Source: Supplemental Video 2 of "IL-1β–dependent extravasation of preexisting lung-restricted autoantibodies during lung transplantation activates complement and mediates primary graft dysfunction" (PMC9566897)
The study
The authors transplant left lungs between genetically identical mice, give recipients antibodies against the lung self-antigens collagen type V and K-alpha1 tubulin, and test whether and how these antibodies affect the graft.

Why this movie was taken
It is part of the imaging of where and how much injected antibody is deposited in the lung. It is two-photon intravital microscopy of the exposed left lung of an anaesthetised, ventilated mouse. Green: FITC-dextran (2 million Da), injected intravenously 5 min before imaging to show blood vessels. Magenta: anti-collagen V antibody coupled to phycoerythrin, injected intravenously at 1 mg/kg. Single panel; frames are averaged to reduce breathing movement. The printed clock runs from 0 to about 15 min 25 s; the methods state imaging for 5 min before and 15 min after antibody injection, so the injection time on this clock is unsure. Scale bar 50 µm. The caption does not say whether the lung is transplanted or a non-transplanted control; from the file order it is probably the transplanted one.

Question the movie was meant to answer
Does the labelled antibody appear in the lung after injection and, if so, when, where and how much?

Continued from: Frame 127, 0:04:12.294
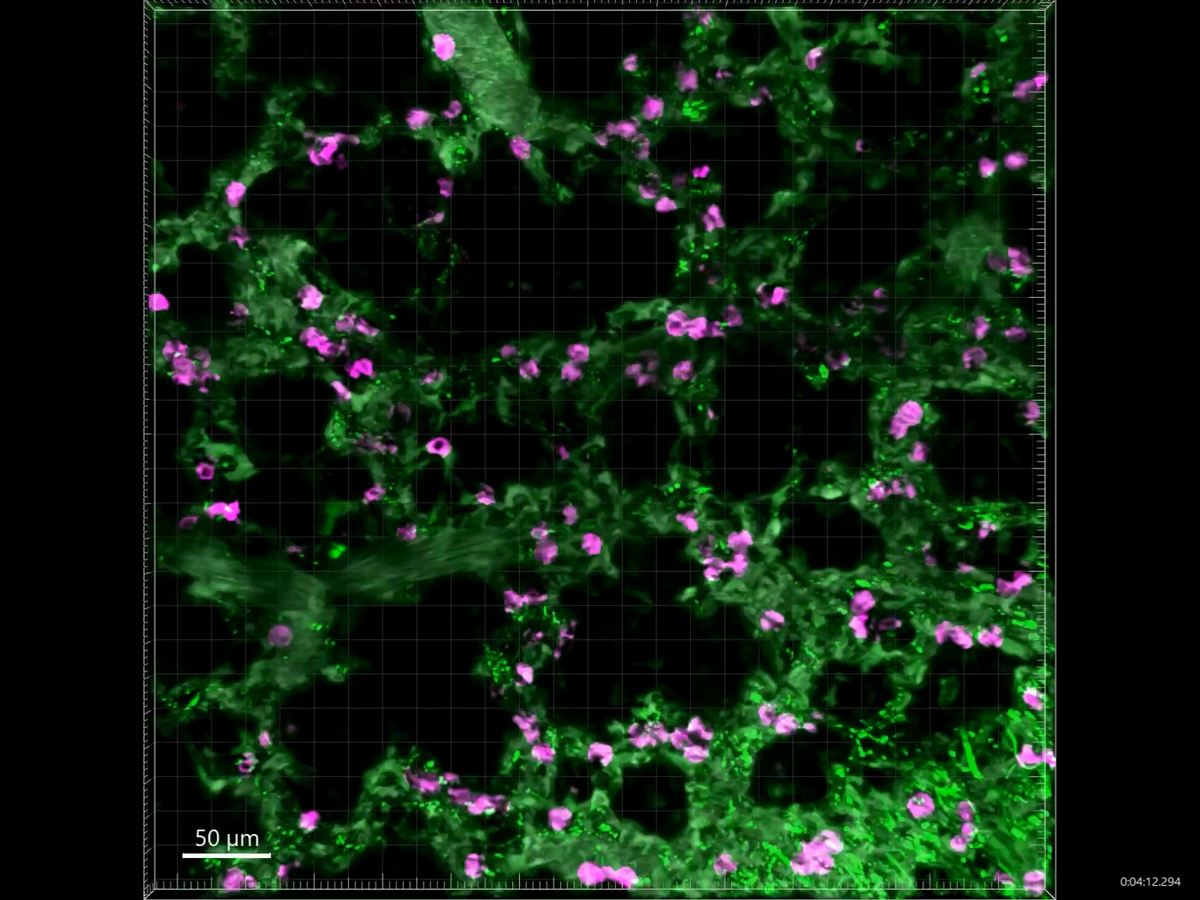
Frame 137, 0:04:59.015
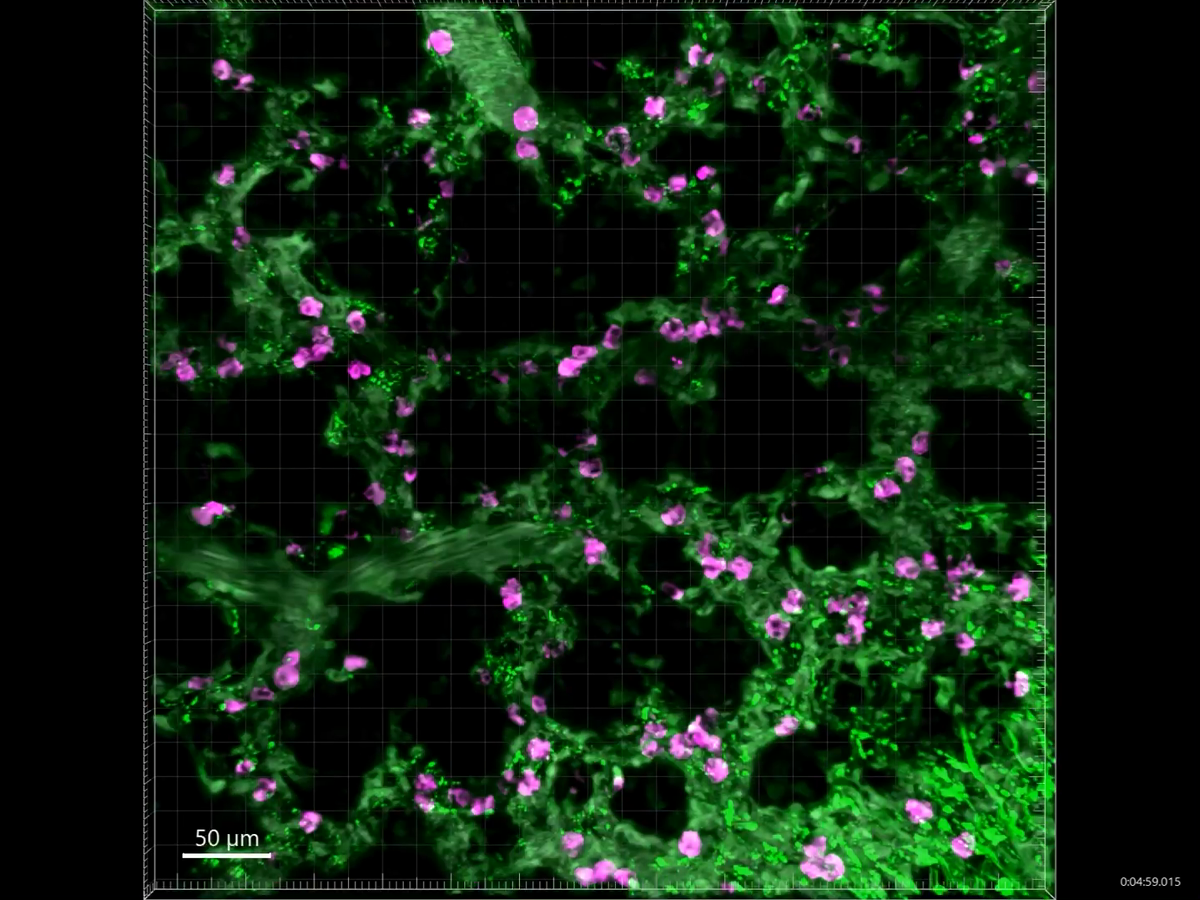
At least one antibody-labelled cell now looks firmly held in the lung's circulation: the round cell on the large vessel's side wall keeps its place through another image refresh. A second has appeared downstream or upstream in the same vessel, near its narrowing end, beside a cell already there. Firm adhesion to endothelium is probable for the first, while the newcomer may simply be pausing.

Elsewhere, traffic continues. The compact pair in the small vessel gives way to three spaced cells in file, and the lone cell in the other large vessel is replaced by two, about 20 µm farther from the branch. Clusters persist along several septa, suggesting preferred holding sites.

The septal ring-shaped cell I took as held is gone, so its stop was brief or it left the focal plane, since dextran outlines show some depth change. All this comes from one refresh, by 4:40, so speeds remain unknown. One labelled cell seems to lie in an air space, but an unseen wall could explain it. Still no fibrils or alveolar flooding are evident.

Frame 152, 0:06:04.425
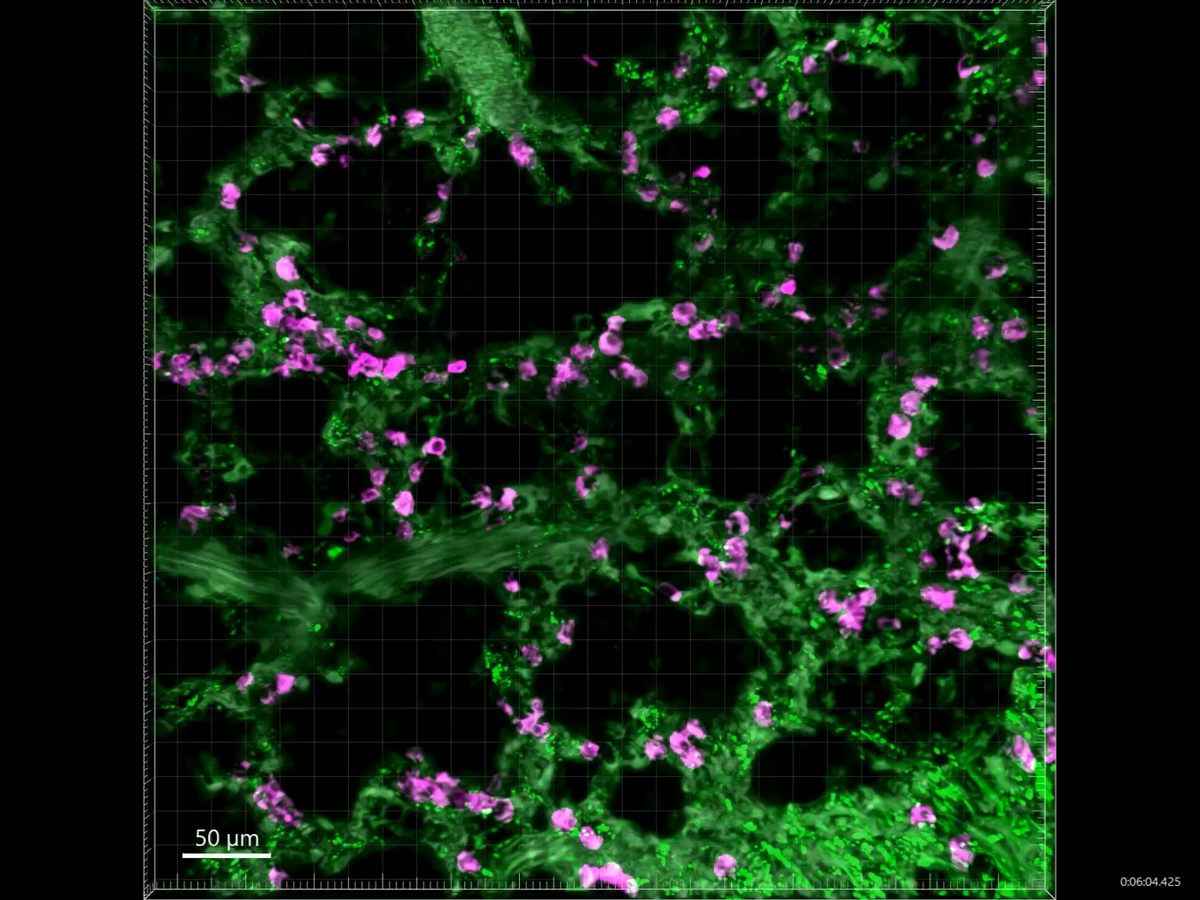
Antibody-labelled cells are now gathering in the alveolar capillaries while leaving the larger vessel. One septal junction that held a loose group at 4:59 carries a crowded train of cells by 5:55. In a septum farther along, a few cells have become a packed chain about 60 µm long, present in all three refreshed images (5:08, 5:36 and 5:55). Another clump also persists through all three. Cells probably arrive at these narrow segments faster than they leave, perhaps obstructed by those ahead or sticking to endothelium or each other, although depth shifts prevent a reliable total count.

The wall cell I called firmly held is gone by 5:08, with its vessel still in view, so its stop was reversible, lasting roughly a minute.

The file in the small vessel swells to a tight group at 5:08, then thins to three spaced cells, so some clusters still disperse. A new lacy cluster at 5:55 probably consists of cells deformed in the capillary mesh. No clear fibrils or alveolar flooding appear.

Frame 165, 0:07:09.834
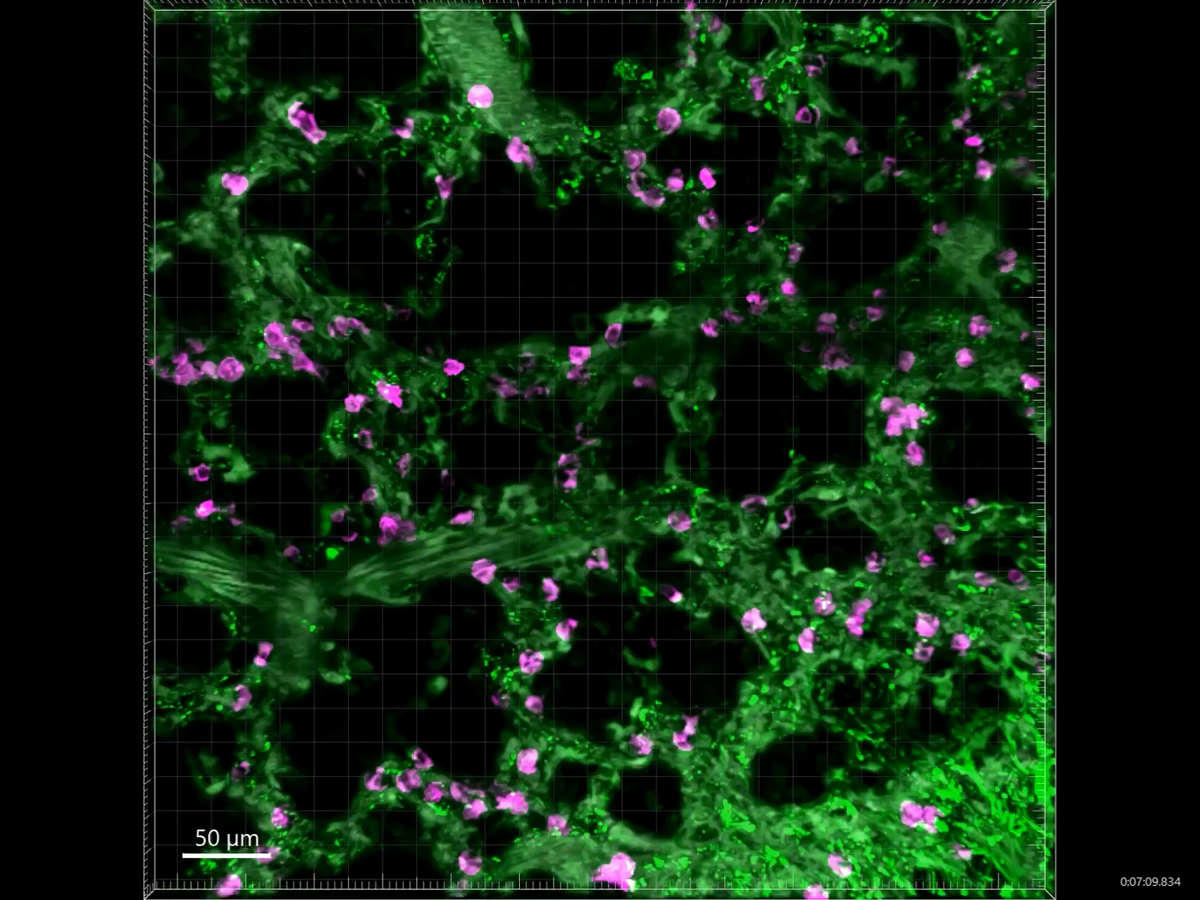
The crowded antibody-labelled cells are dispersing, so the gathering I described in the capillaries was at least partly temporary. The packed train at the septal junction thins by 6:23, regroups as a lumpy cluster by 6:41 and is smaller again by 7:09, while the 60 µm chain opens into separate cells. The lacy cluster is also gone. Dextran outlines at 7:09 broadly resemble those at 6:04, so depth alone is unlikely to explain this; the cells were probably delayed by narrow segments or each other rather than permanently stuck.

Other cells remain held. One just beyond the large vessel's narrowing end and a small bright one in a septum occupy nearly the same places in all four distinct images. A thin septal cell also stays, drawn into a taper at 6:41, as expected of a leukocyte squeezed in a capillary.

Traffic continues: the small vessel's three-cell file compacts into a clump, and a round cell appears in the large vessel at 7:09. No labelled fibrils or alveolar flooding are evident.

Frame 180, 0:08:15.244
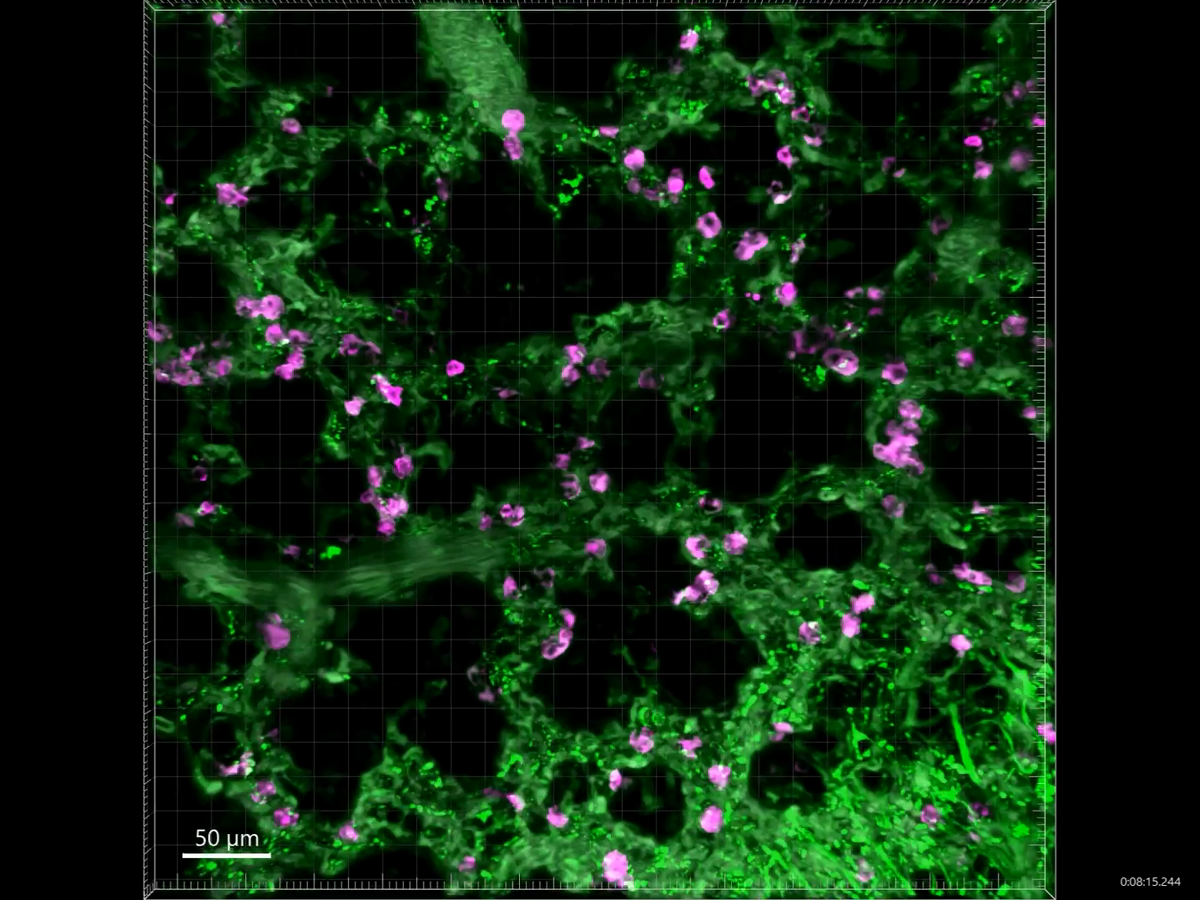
Antibody-labelled cells keep jamming and clearing, while a minority stay held. The cell just beyond the large vessel's narrowing end remains in both refreshed images (7:47 and 7:56). The round cell upstream or downstream of it at 7:09 is gone by 7:47, but by 7:56 another sits directly against it, as if a held leukocyte slows the next. The small bright septal cell also stays, strengthening its case for retention.

The small vessel's clump stretches into a column about 50 µm long, then bunches again. Six or so cells gather in a septum by 7:56, while the former 60 µm chain largely disappears. Its septum now shows a fuller dextran mesh, so depth may explain part of that loss.

Straight, bright strands return to focus in one region. They have come and gone with depth since before injection, when they already shone without antibody, so they are structures of the tissue rather than new deposits, probably pleural collagen or elastin showing by intrinsic signal. No antibody visibly coats them, though collagen V is often buried inside fibrils. The alveoli remain largely dextran-free.

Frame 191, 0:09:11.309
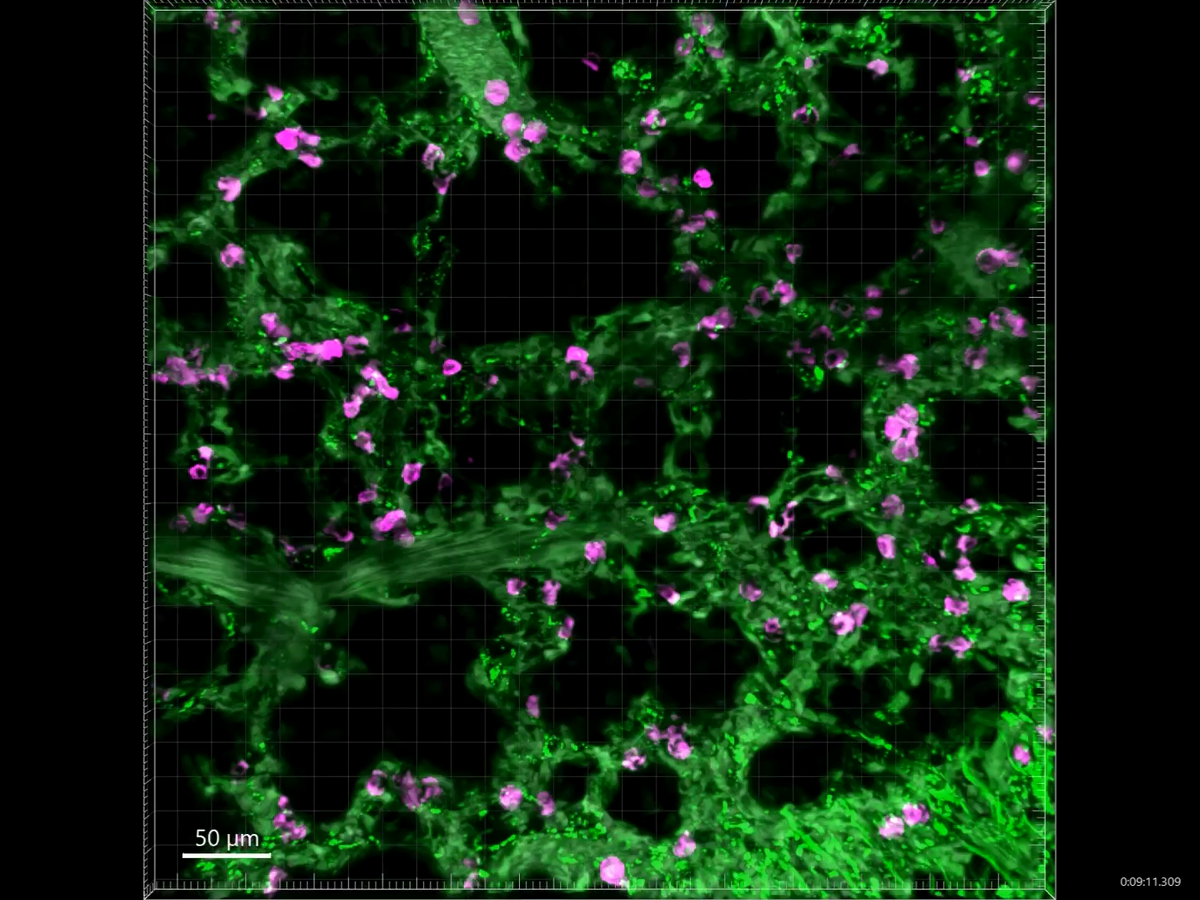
Antibody-labelled cells are queuing where the large vessel narrows, supporting the idea that one held leukocyte delays the next. Two cells abut there at 8:15, three lie in a short string at 8:24, two are present at 8:52, and by 9:11 three are packed together with a fourth close behind in the vessel and another farther along it. Slow entry into narrower branches or adhesion could both cause this.

Other stops vary in duration. A round cell in a branch of the other large vessel keeps its place through 8:52 but is gone by 9:11. The small bright septal cell has now stayed for nearly four minutes, and a large round cell beside the fibrous region holds through all four distinct images. The small vessel's column opens into separate cells, then repacks into a rosette, while another septum gains a bright, bar-like cluster.

Depth has clearly changed by 9:11 around the fibrous region, so cell losses there are uncertain. The more exposed strands still show no antibody coating, and the alveoli remain largely dextran-free.

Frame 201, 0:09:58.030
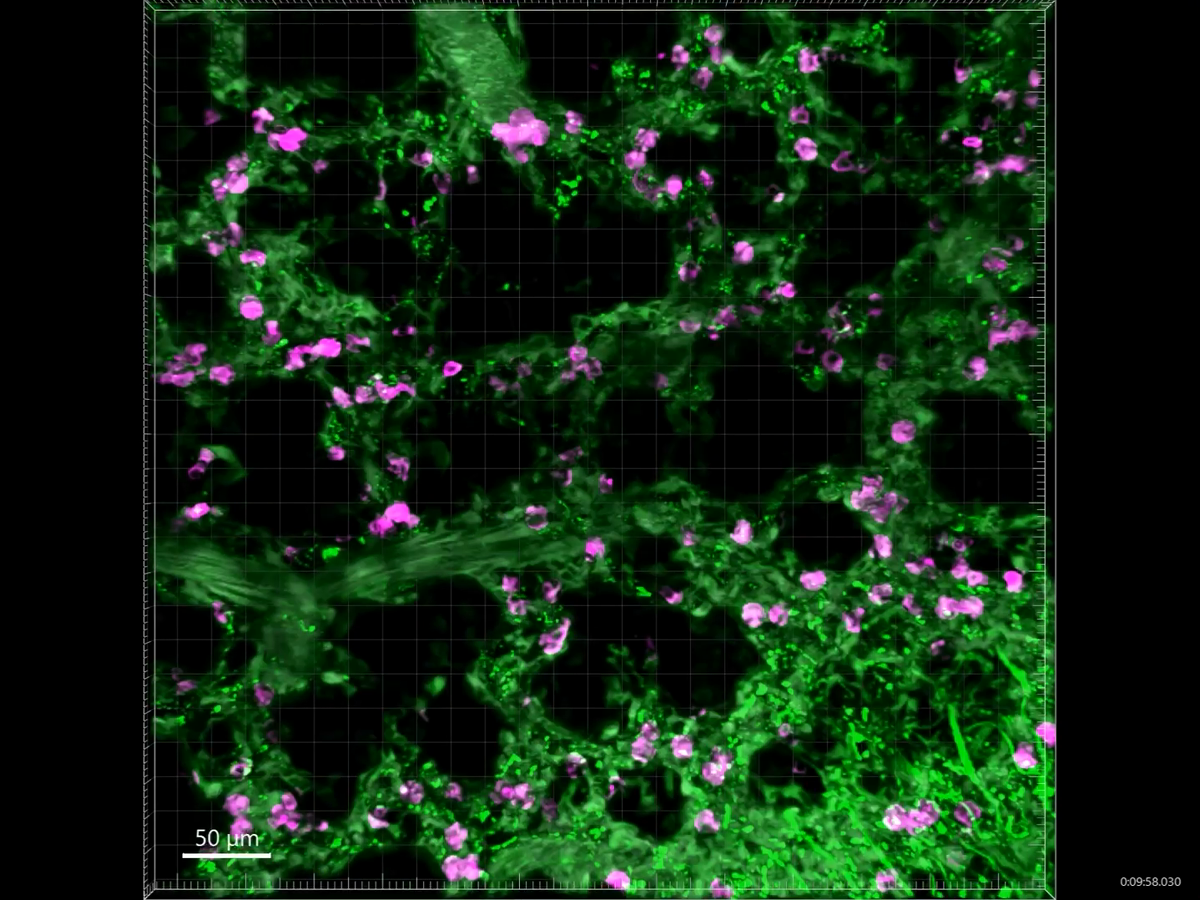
The queue where the large vessel narrows has tightened into a compact clump about 30 µm across, and the labelled cells seen farther along that vessel are gone. They may have joined the clump, although they could equally have passed through or left the focal plane. This fits antibody-labelled leukocytes piling up at a narrow entrance, perhaps also sticking to endothelium or each other.

Another jam is loosening: in the small vessel, the rosette is replaced by one round cell, while a similar cluster now lies about 40 µm along, at the septal junction. The group may have moved on together, or different cells may have gathered there. The small bright septal cell stays put, as does one beside the lower large vessel, so held and travelling cells still coexist.

All this appears in one refresh, by 9:39, so speeds are unknown. Depth has shifted again around the fibrous region, making apparent gains there uncertain. The strands remain without visible antibody, and the alveoli largely without dextran.

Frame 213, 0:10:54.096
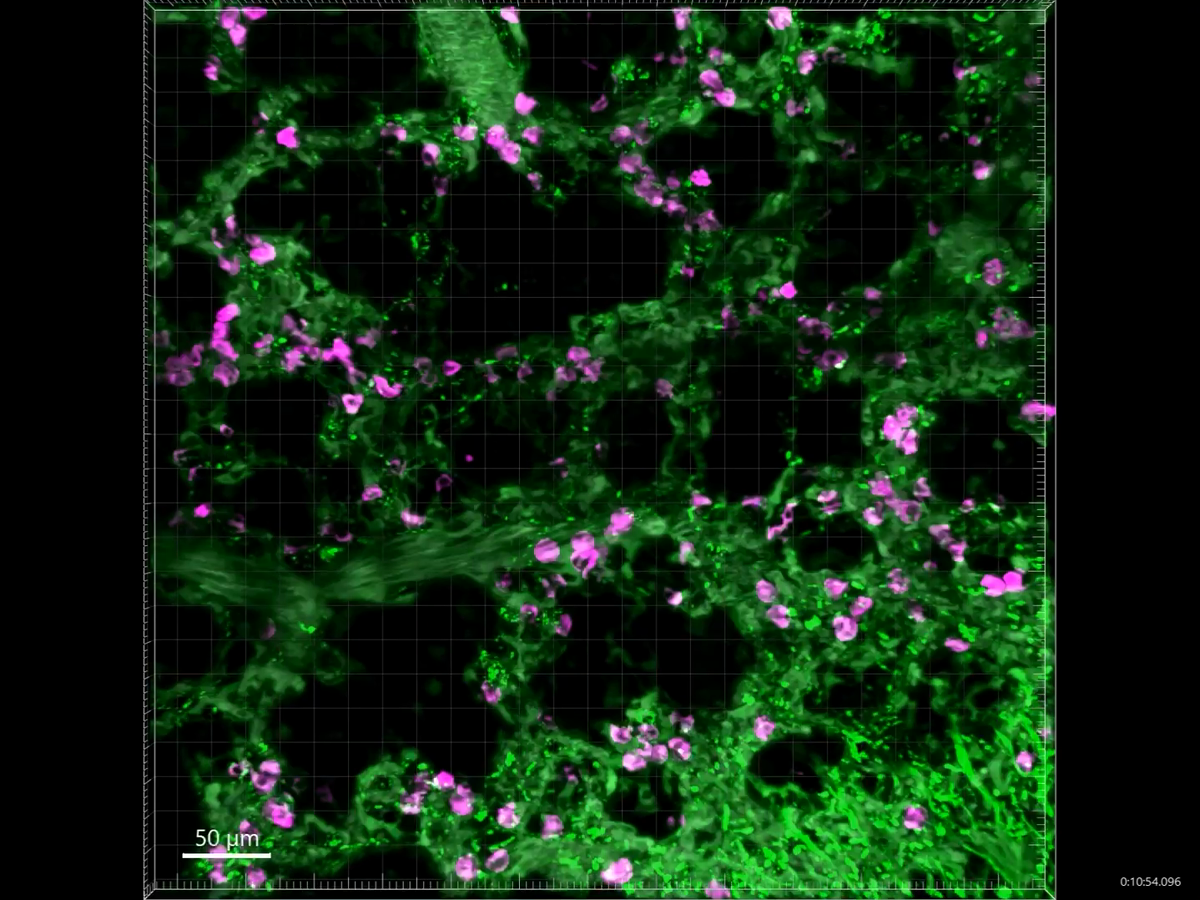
The jam at the large vessel's narrowing end is breaking up, so those antibody-labelled leukocytes were delayed there rather than locked together. The clump is still compact at 10:07, three round cells stand apart by 10:26, and by 10:54 a pair remains with others spaced along the adjoining walls. The dextran-filled vessel looks much the same throughout, which favours real dispersal over a depth shift.

Elsewhere jams are re-forming. The small vessel's single round cell is replaced by a clump at 10:07, an elongated group at 10:26 and a rosette by 10:54. Several round cells now gather toward the end of the lower large vessel, while one in its branch holds through two distinct images, then goes.

The small bright septal cell keeps its place, now for over five minutes, so retention there looks firm. Along a small alveolus, stretched cells at 10:26 have thinned out by 10:54, but depth shifts nearby make that uncertain. The strands still show no antibody coating, and the alveoli remain largely dextran-free.

